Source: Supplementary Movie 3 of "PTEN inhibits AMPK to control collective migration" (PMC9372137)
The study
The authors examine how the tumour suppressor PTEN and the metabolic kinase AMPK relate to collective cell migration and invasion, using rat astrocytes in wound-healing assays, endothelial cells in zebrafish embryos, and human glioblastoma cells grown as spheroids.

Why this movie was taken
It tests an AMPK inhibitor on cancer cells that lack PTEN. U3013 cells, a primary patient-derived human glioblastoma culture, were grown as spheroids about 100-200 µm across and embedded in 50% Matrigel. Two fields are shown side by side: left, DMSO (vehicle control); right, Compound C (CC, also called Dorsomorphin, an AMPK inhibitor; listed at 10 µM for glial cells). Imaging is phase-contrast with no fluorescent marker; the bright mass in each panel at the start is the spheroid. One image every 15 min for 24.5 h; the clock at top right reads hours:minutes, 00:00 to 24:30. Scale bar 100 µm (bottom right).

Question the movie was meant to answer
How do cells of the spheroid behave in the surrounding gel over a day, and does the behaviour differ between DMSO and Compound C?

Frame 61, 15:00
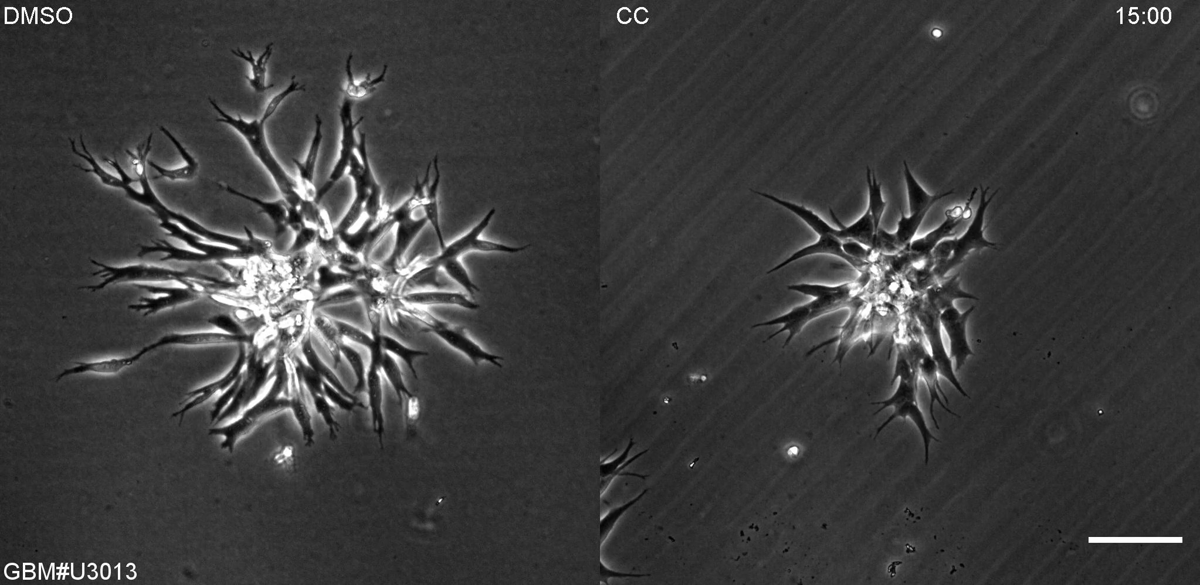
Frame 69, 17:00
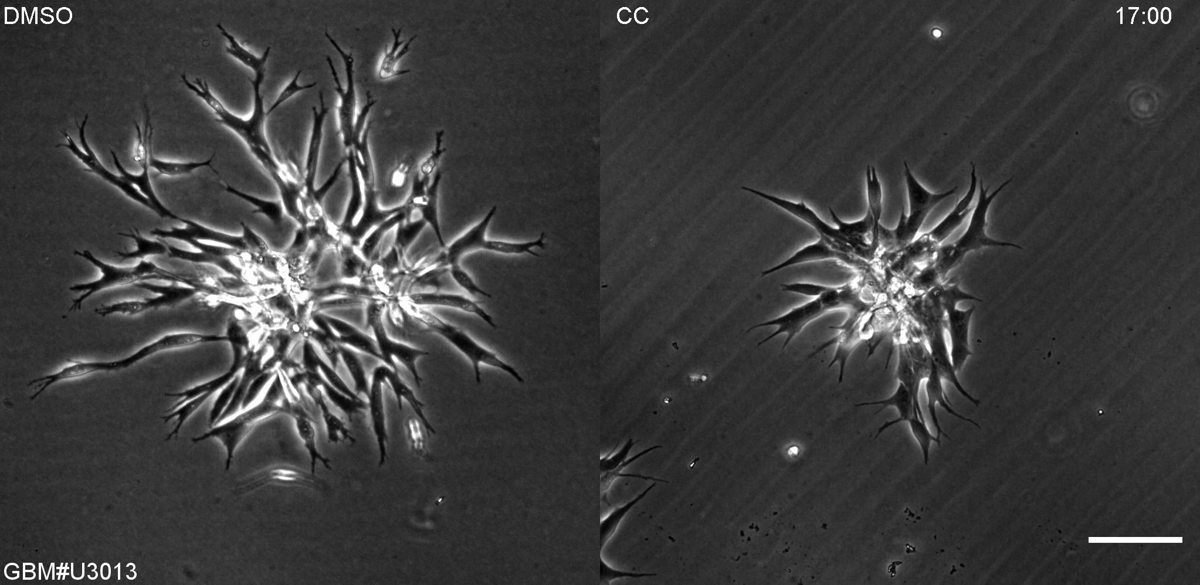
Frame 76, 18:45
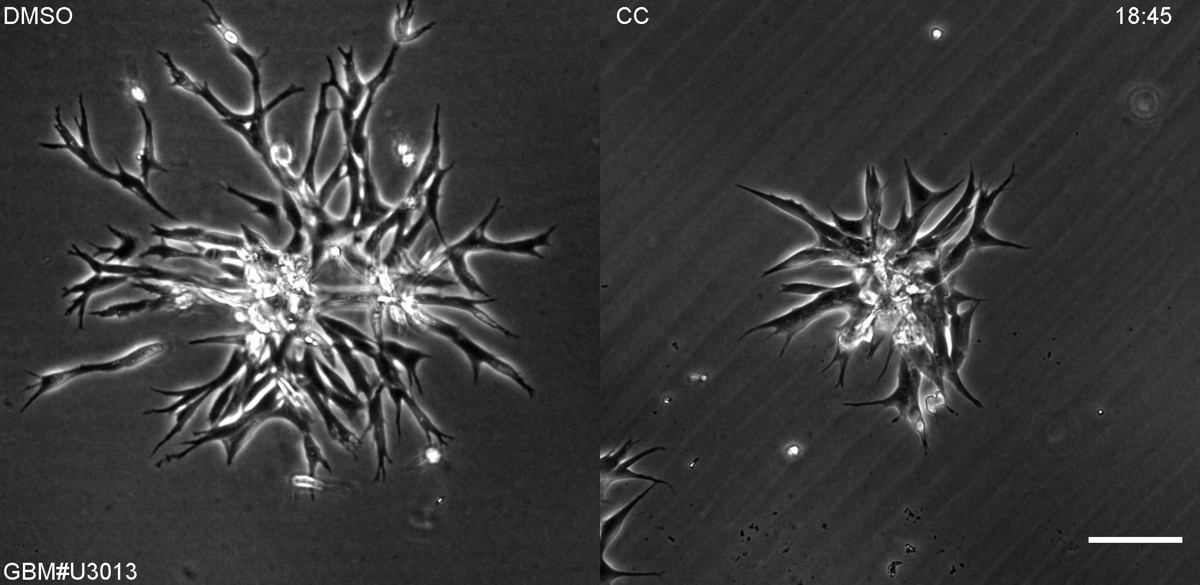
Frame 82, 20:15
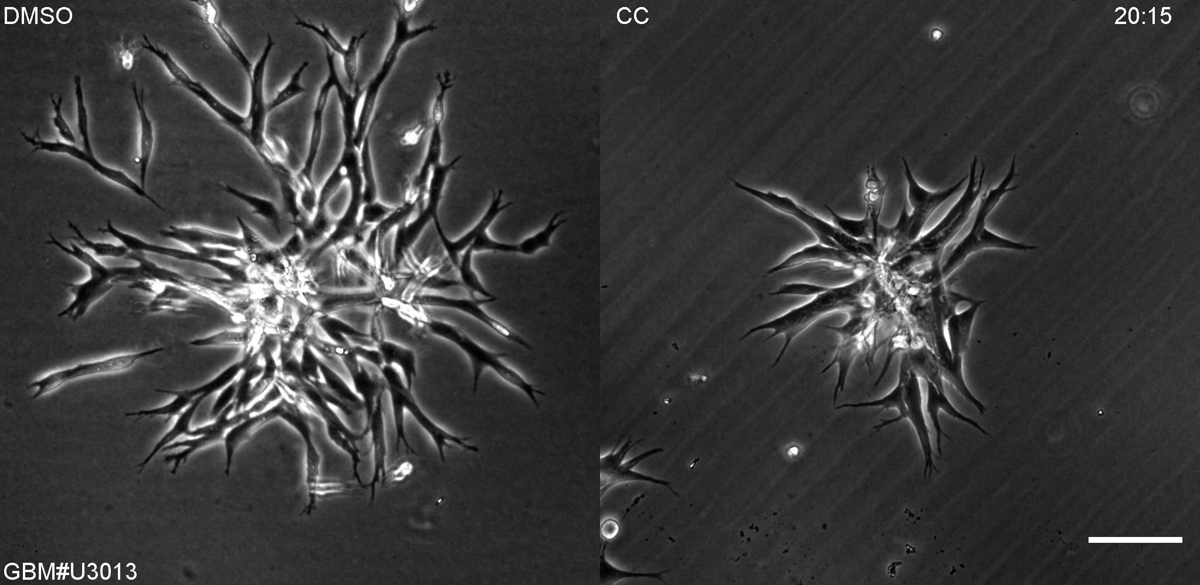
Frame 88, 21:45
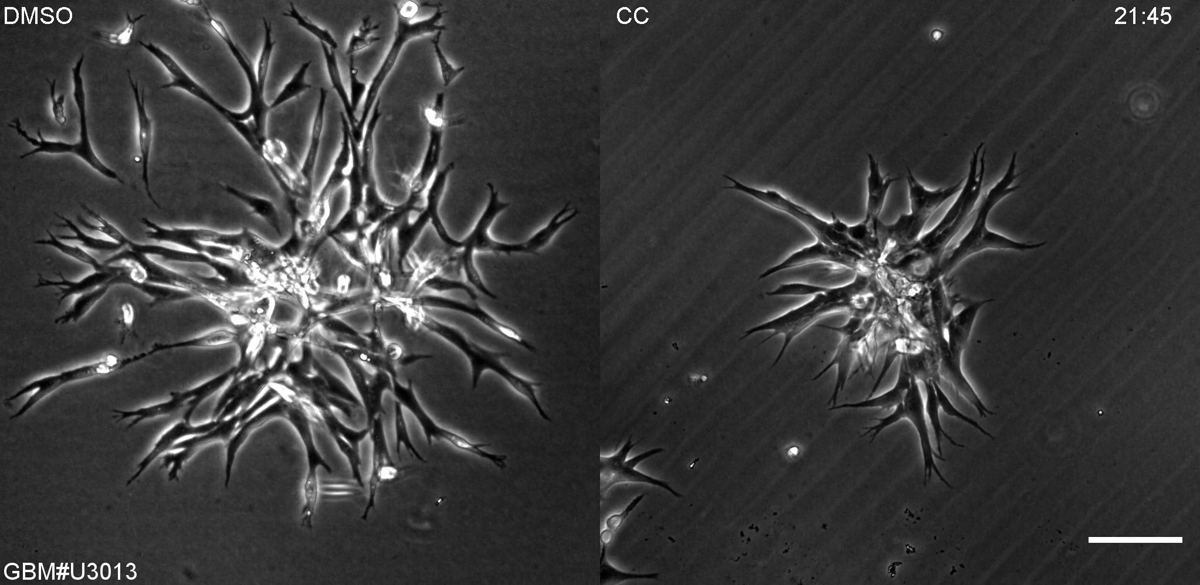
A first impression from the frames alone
Two cells beyond the rim turn sideways, converge and appear to meet. Seen: after moving outward, the first (bar-like) body drifts steadily along the rim from about 17:00. The second moves outward until about 18:45, then reverses sideways toward the first. Their separation shrinks from well over 100 µm until they form one bright composite around 23:45-24:30. Most other cells move radially. The notes mention only a fast cell changing depth. Inference: mutual attraction through matrix tension, guidance by a matrix interface or a hidden process in another plane, or chance.

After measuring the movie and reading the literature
Two blurred glioma cells turn sideways and converge
Two blurred tumour cells outside a glioblastoma spheroid do turn sideways and close from about 150 to about 25 µm, each by growing a side branch and moving into it, but one pair without depth information cannot show that they attract or touch each other.

Limits first. This is one converging pair in one DMSO field; depth, cause and contact could not be tested, and a test of my own strand-joining idea gave no support.

The event itself is real. Two bright, defocused cells leave the lower rim, turn sideways and close from 148-151 µm (frames 68-73) to 61 µm (frame 86) and 24 µm (frame 97). A fixed fleck moves at most 1 px and no frame repeats.

How they turn can be seen. The left cell (A) crawls out radially, then puts out two opposed side processes from a nearly stationary body in frames 61-69, and the body later slides to the right. The right cell (B) goes outward until 18:45-19:00, rounds up, grows a process to the left and follows it. Turns are about 70° and 95°. Two other free defocused cells also fork before changing course, with turns of 42° and 36°. So forking occurred in 4 of 4 tracked free cells, and turns above 45° in 2 of 4, both in this pair. Calling this leading-process branching with cell-body translocation is inference from shape; there is no nuclear label.

Does each turn because of the other? The movie cannot say. For attraction: both turn face to face, and uniform random headings bring them as close in only 1.9% of trials. Against: the pair was picked because it converged, left-or-right tangential turns give 9.8%, B stalls in frames 86-92, and processes extend beyond the meeting place at frames 95-99. B's direction fits the strand ahead and the partner equally well. Capture by a strand is not established either: one of four cells halts on a strand to the end, B only pauses, A crosses one without stopping, and endpoints are no nearer strands than random headings give, using a mask that missed some visible strand tips.

Nor is contact shown. A is strongly defocused and B compact, suggesting different depths for much of the approach, and A overlaid an in-focus cell in frames 74-84 without visible effect. At the end both remain distinguishable, though sharper fringes leave a meeting possible.

The source paper reports radial invasion only: Fig. 5, Methods and Supplementary Information contain no pair behaviour. The other two movies are flat wound assays. Glioblastoma cells following each other in gel is known, as are filamentous contacts between glioma cells. I keep independent branch choice at about 0.6 and long-range attraction at 0.1. A z-stack series counting all pairs would decide.

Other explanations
1) Overlap in projection without contact (a question about the ending). For: A shows two stripes about 7 px apart, B is mostly compact and bright; A changed from bright-centred to double-striped on leaving focus, so it is probably farther from focus than B (inference). A overlaid an in-focus cell in frames 74-84 without visible effect. Against: fringes sharpen as the bodies meet, so depths may converge. True contact about 0.35; untested.

2) Mutual attraction through matrix tension or a diffusible cue. For: 1 of 1 pair turns face to face; uniform-heading null 1.9% for closest approach at or below 24 µm, 4.3% within 40 µm; B's heading (160°) lies within 9° of the bearing to A (169°) and 3° of that to the strand (163°), so it fits both. Against: pair chosen because it converged; left/right tangential null (±30°) 9.8%, or 15.9% within 40 µm; B stalls while 48-61 µm from A; processes pass beyond the strand. About 0.12.

3) Process contact, then reeling in. For: facing processes lie in the gap in frames 76-84, and B speeds up as they near. Against: contact never resolved. About 0.12.

4) Capture by, or following of, a shared strand. D halts (1 of 4), B pauses; A and C do not halt; endpoint test unsupportive and its mask failed its control. About 0.1 as the main cause.

5) Sliding along a gel or plate interface. For: defocus is broadly steady after turning. Against: no interface visible, and it would not explain facing directions. About 0.06.

6) Drift or splice: rejected.

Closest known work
Nearest, opened in passages: PMC3245298, a model built on glioblastoma spheroids in gel. Cells follow one another in chains ('homotype attraction', cited from earlier experiments) because an existing path is easiest. Same: glioblastoma cells in gel approaching their own kind. Differs: within radial branches and modelled, not two detached cells moving sideways. Left as new: one unreplicated tracked example of facing turns.

PMC10937189 (opened, passages): paediatric glioma spheroids on laminin and in Matrigel; filamentous N-cadherin contacts join leader cells. Differs: other tumour; no sideways convergence in the passages read.

PMC5602046 (opened, passages): glioma spheroids invade as single cells, strands and networks with dendrite-like contacts and along basement-membrane interfaces. Differs: no tracked pair in the passages read.

PMC7044427 (opened, passages): glioblastoma stem-cell migration; nothing on pair approach in the passages read.

PMC7642122 (search only, not opened): leading-process branching and nucleokinesis in interneurons. PMC6396918 (search only, not opened): keratocyte pairs turning before touching, through the substrate.

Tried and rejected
Drift and repeated frames: excluded.
Centroid track of A: jumped to an overlying cell; replaced by a stripe filter.
Division of A at frames 62-64: rejected by shape; its four-lobed look resolves into opposed processes of one body.
Random-heading nulls: 1.9% uniform, 9.8% tangential; inconclusive because the pair was chosen post hoc.
Heading toward partner or strand: bearings 169° and 163°, not separable.
Strand-joining claim of my first draft ('end over the same strand' as a cause): tested twice. First mask failed a strand control and flagged a point meant to be blank. Second gave no excess closeness to strands and also failed strand controls. Claim withdrawn to 'untested'.
C as a non-turning control: withdrawn; closer views show C also forks.
Searches for pair attraction found no such report.

